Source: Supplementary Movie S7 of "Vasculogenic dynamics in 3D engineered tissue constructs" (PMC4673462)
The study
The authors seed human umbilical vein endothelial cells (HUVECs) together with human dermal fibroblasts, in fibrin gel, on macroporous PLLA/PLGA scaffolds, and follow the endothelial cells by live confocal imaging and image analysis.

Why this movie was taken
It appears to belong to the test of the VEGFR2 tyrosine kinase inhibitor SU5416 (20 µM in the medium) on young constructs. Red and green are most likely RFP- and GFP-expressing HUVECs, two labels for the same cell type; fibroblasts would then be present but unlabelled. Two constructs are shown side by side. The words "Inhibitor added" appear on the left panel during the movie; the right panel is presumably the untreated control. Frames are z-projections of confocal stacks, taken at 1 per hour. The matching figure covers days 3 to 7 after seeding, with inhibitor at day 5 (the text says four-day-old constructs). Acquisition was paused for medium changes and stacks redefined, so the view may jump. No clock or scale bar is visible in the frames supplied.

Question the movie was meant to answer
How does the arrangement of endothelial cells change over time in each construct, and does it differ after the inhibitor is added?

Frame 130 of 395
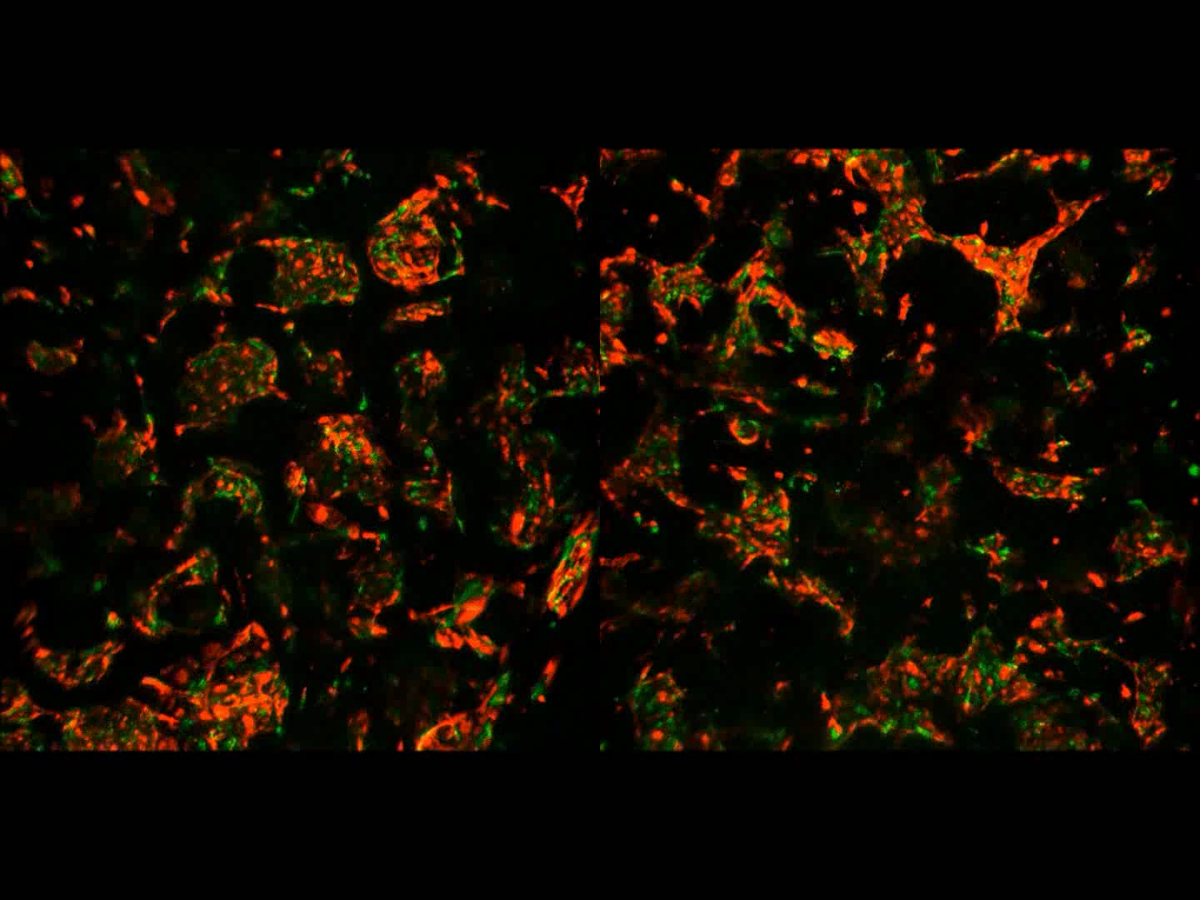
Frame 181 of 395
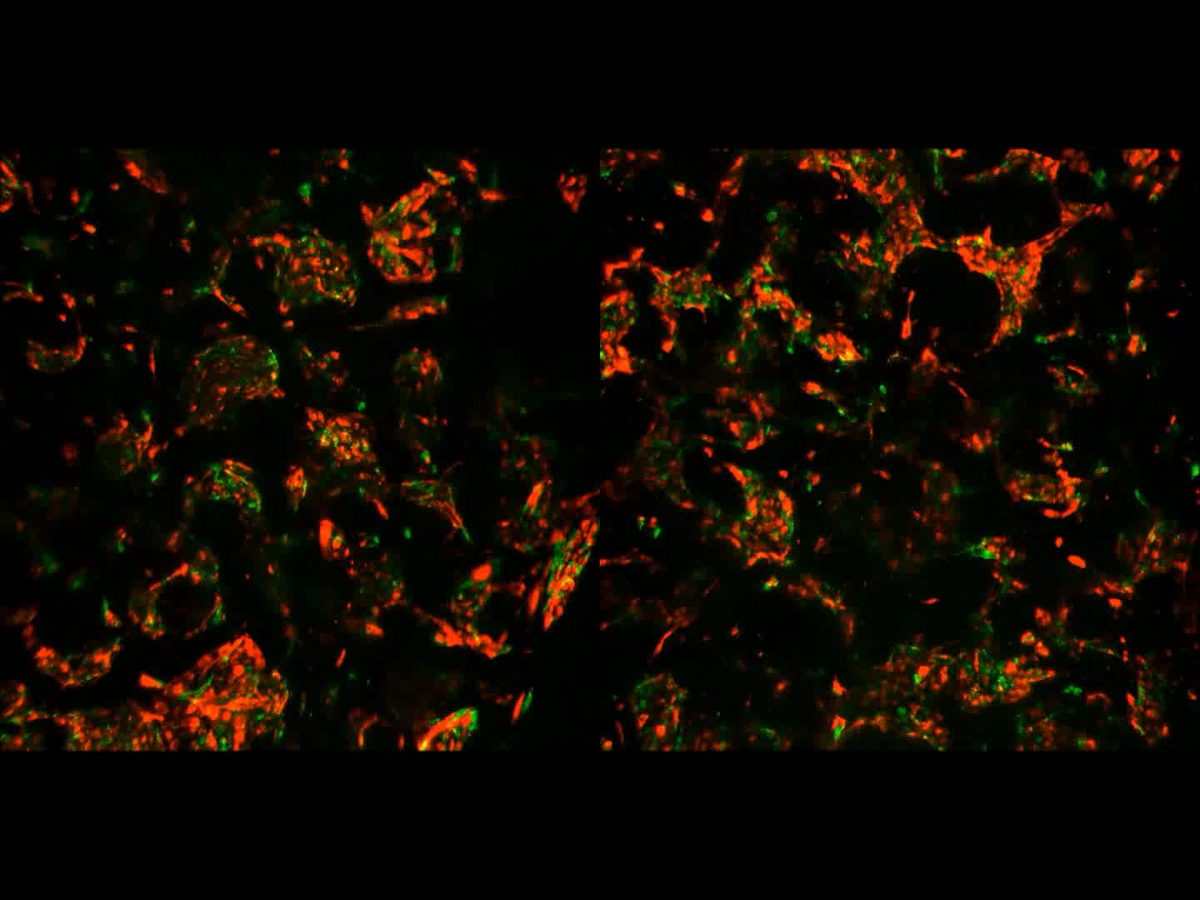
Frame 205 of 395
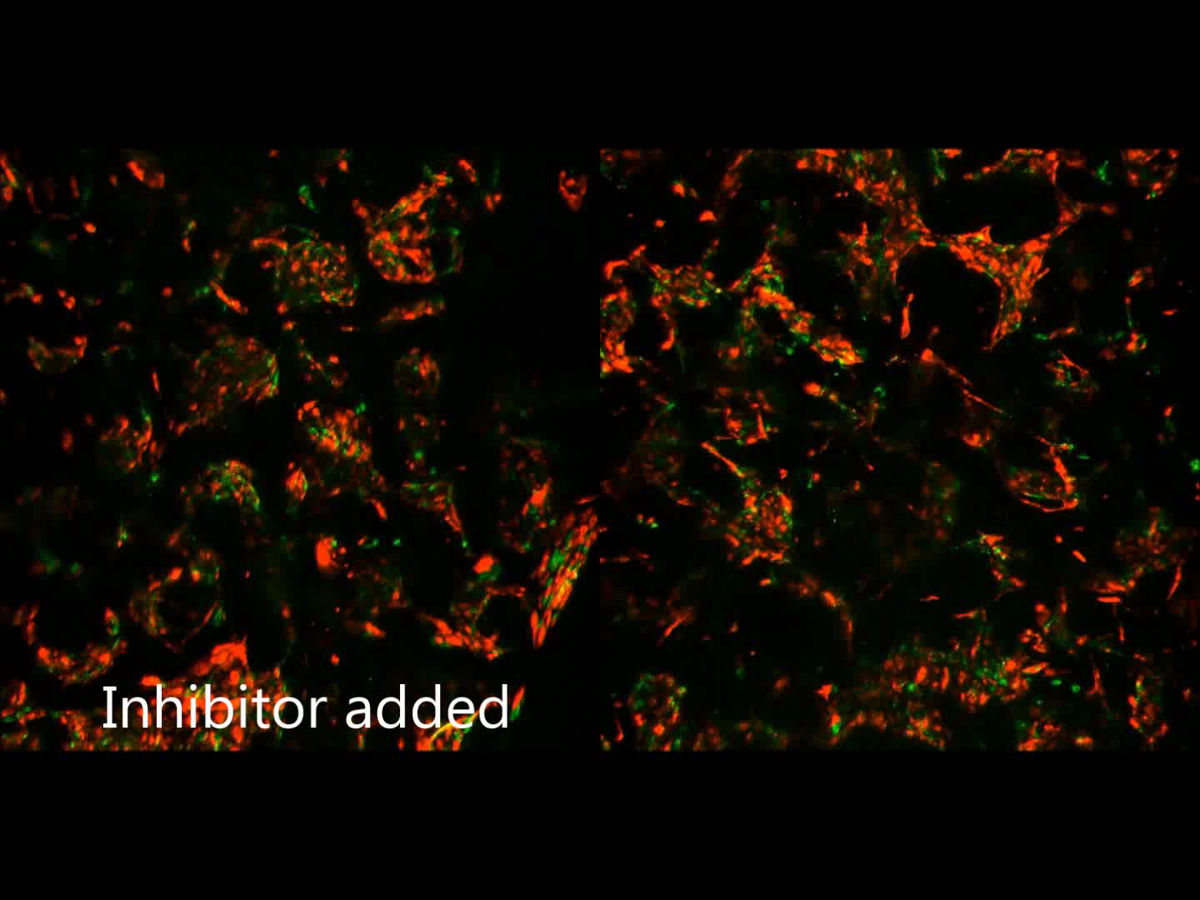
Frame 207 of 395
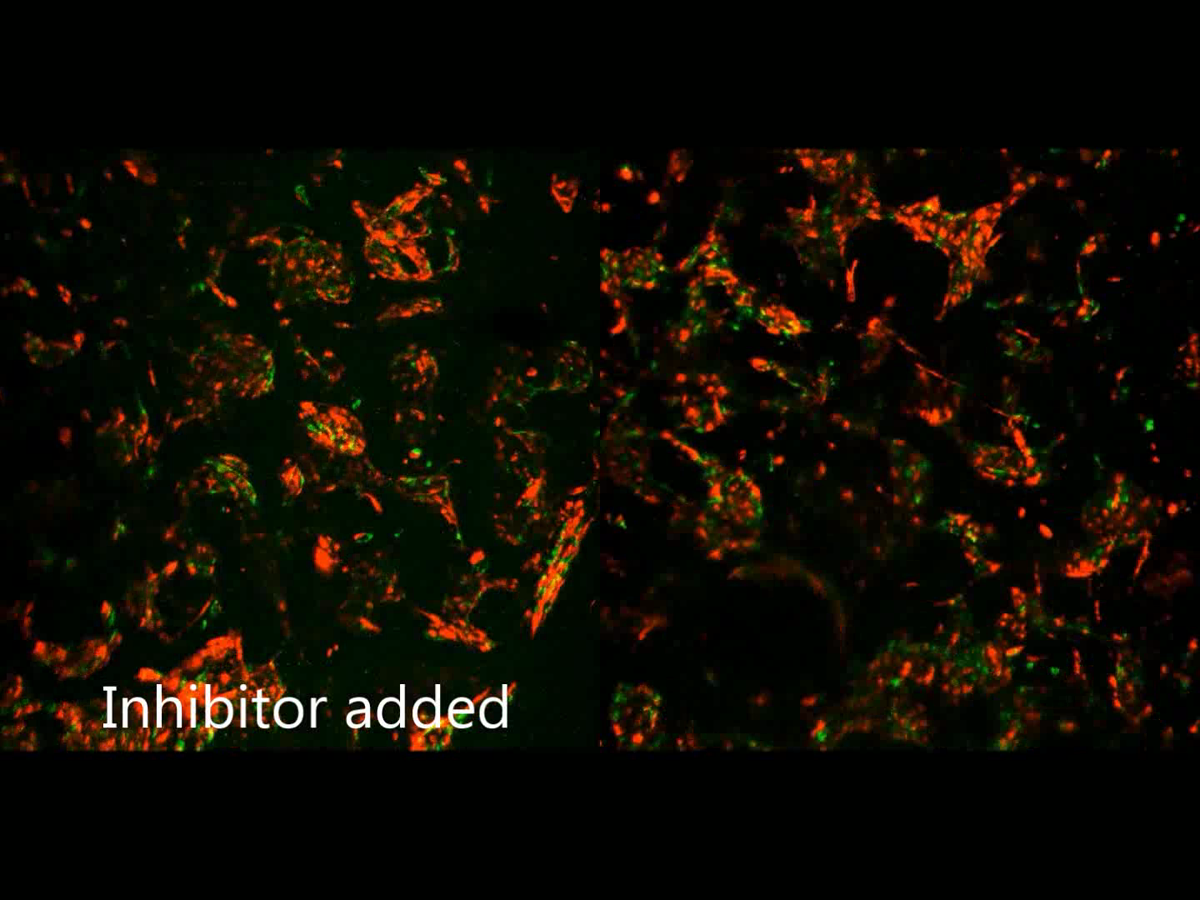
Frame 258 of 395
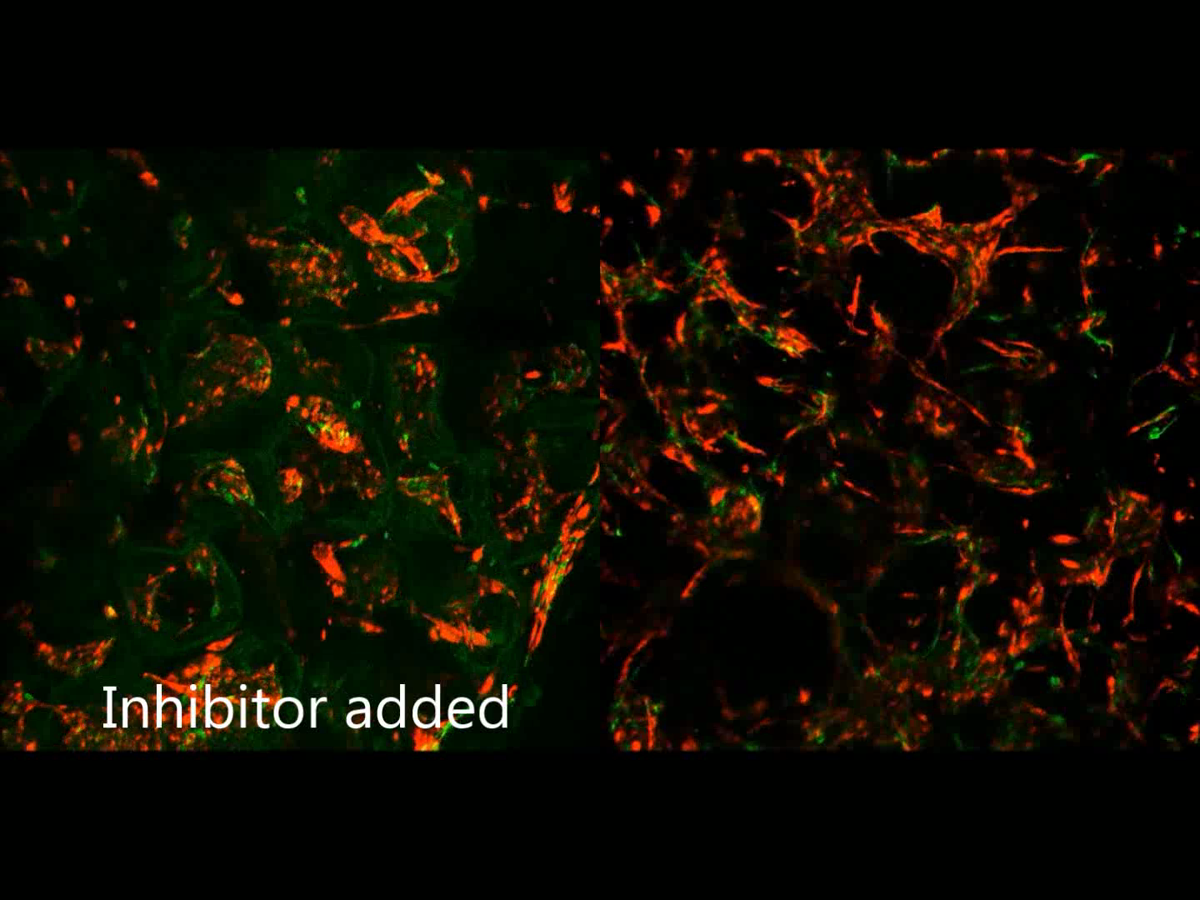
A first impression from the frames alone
A stranded cell appears to become the core of a later bridge between clusters. Seen: the curled cluster below the sheet falls apart into scattered compact cells (about 49 to 101). One cell or pair stays near one side of the gap, lengthening by 134, shortening to a triangle near 157, and becoming a dumbbell and then a rod by 190. It keeps its place relative to the gap through the view shift at 207. A foot appears at its lower end by 246 to 258, a thin process meets its top near 279 to 290, and by 301 to 335 the same position holds the thick sprout that reaches the cells below. Earlier notes treated the rod and the sprout as separate structures. Inference: the bridge may be assembled by capturing a waiting cell rather than by a tip advancing from the sheet, so debris of a failed structure would seed the next one. This spans roughly 40 hourly images. Sprouting is usually described as tip-led extension; recruitment of isolated cells is also known in vasculogenesis, so the novelty lies in the long wait and reuse.

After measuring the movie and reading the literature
Stranded vessel cells later joined by a sprout
In one lab-grown blood-vessel network, a small patch of vessel-lining cells sat alone in a gap for about two days, stretched into a rod, and then appeared to be joined by outgrowths from a neighbouring sheet into a thin strand across the gap.

While endothelial cells pull into clusters, some remain in the gaps. Did one such remnant in the control construct become the core of a later bridge?

What cannot be claimed comes first. Contact in depth needs the z-stacks, and a seeding role needs ablation; neither is available. A group test also failed to hold: isolated red objects joined the network more often in the control (7 of 20) than under inhibitor (0 of 16) at one threshold, but not at lower, higher or brightness-adjusted thresholds. I therefore make no statement about how common this is, or whether VEGFR2 is needed.

What is seen is one object, followed through hourly images. It is compact from frame 49, four-pointed at 113-121, a rod at 134, a triangle at 156-177, then a dumbbell and rod from 186. It keeps its place against the gap edge across the stack redefinition at 207, the weakest link in the track. It stays separate until about 267-276, roughly 50 hours. At the lowest threshold the backward track merges with a neighbour at 198.

It is then met from both ends, in projection: a foot below at 267-271, a green process from the left at 267-276, a red process from the sheet by 293. By 310 rod and sheet are one stalk, which reaches the lower cells around 335-344. After 301 its cells cannot be told from the sheet's.

Three corrections apply. By the figure's scale bar the rod is 130-185 micrometres long, so probably two or more cells. It traces back to fragments beside the sheet's left limb rather than clearly to the curled cluster. The bridge becomes very thin from 374 and may be parting.

One further clear event exists: in the anastomosis movie S6 a sprout meets a waiting elongated cell, which becomes a terminal bulb and later bears a branch. So the count is two events, in two independent fields.

Physical incorporation is likely (about 75%). That the remnant decided the bridge's position is a guess (about 25%); rod and sprout may share one path, or the sheet may simply have absorbed a bystander.

The paper describes sprout anastomosis and cluster thinning, and discards single cells before its shape analysis; none of its six figures follows this event. Cells joining across gaps is known from gels (PMC4133044), and individual cells assembling with vessel segments from quail embryos (PMC2939056). What remains new is the long stationary wait of one traced remnant: a new case of a known kind.

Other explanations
R1. Overlap in projection, different depths: about 15%. For: no z data. Against: the rod bends and thickens at contact and moves with the stalk.
R2. Sheet-led sprout that passes along or absorbs the rod as a bystander: about 35%, compatible with contact. For: sheet process advances at 280-310; red material thickens the joint; a GFP+ element at the tip at 305-331 resembles tip competition (Fig 2). Against: rod shape continuous through 297.
R3. A different cell after the jump at 207: under 5%.
R4. Debris or dead cell: rejected, it changes shape repeatedly and grows from about 100 to 250 px2.
R5. Rod and sprout both follow the same matrix path, without seeding: about 40%, untested.
(R2 and R5 overlap with incorporation, so the figures do not sum to 100%.)

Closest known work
Nearest: PMC4133044 (opened at passages): bovine aortic EC imaging and a model in which separate cells join and elongate into a network and gaps are bridged along strain lines. Same: separated elongated cells linked across gaps. Differs: 2D compliant gel, hours, no cluster sprout joining a long-stationary remnant.
PMC2939056 (opened at passages): quail embryo; large vessels form by individual EC self-assembly and fusion of vessel segments. Differs: in vivo, motile cells.
PMC4673462 (opened, source): sprout anastomosis, no role for isolated cells.
PMC6779758 (opened at passages) and PMC5405983 (opened, no match): no such event found.
Left as new: only the roughly 50 h wait of one traced remnant before joining, in this culture.

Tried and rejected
Control against inhibitor joining rate: 7 of 22 against 0 of 16 at threshold 90 (p=0.014), but lost at other thresholds and after brightness adjustment; withdrawn as support. On viewing the 7, about 3-4 looked convincing and at least one (row 5) was a doubtful crossing. Random-gap null: confounded by cells staying in place. Bottleneck path: end-points fixed while tissue moved; not used. Cell swap at 207: rejected. S8 as replicate: same field. Origin from curled cluster: not supported. A check returned no output; a check is its faster rerun. Ten searches found no exact match in open papers; not proof of absence.

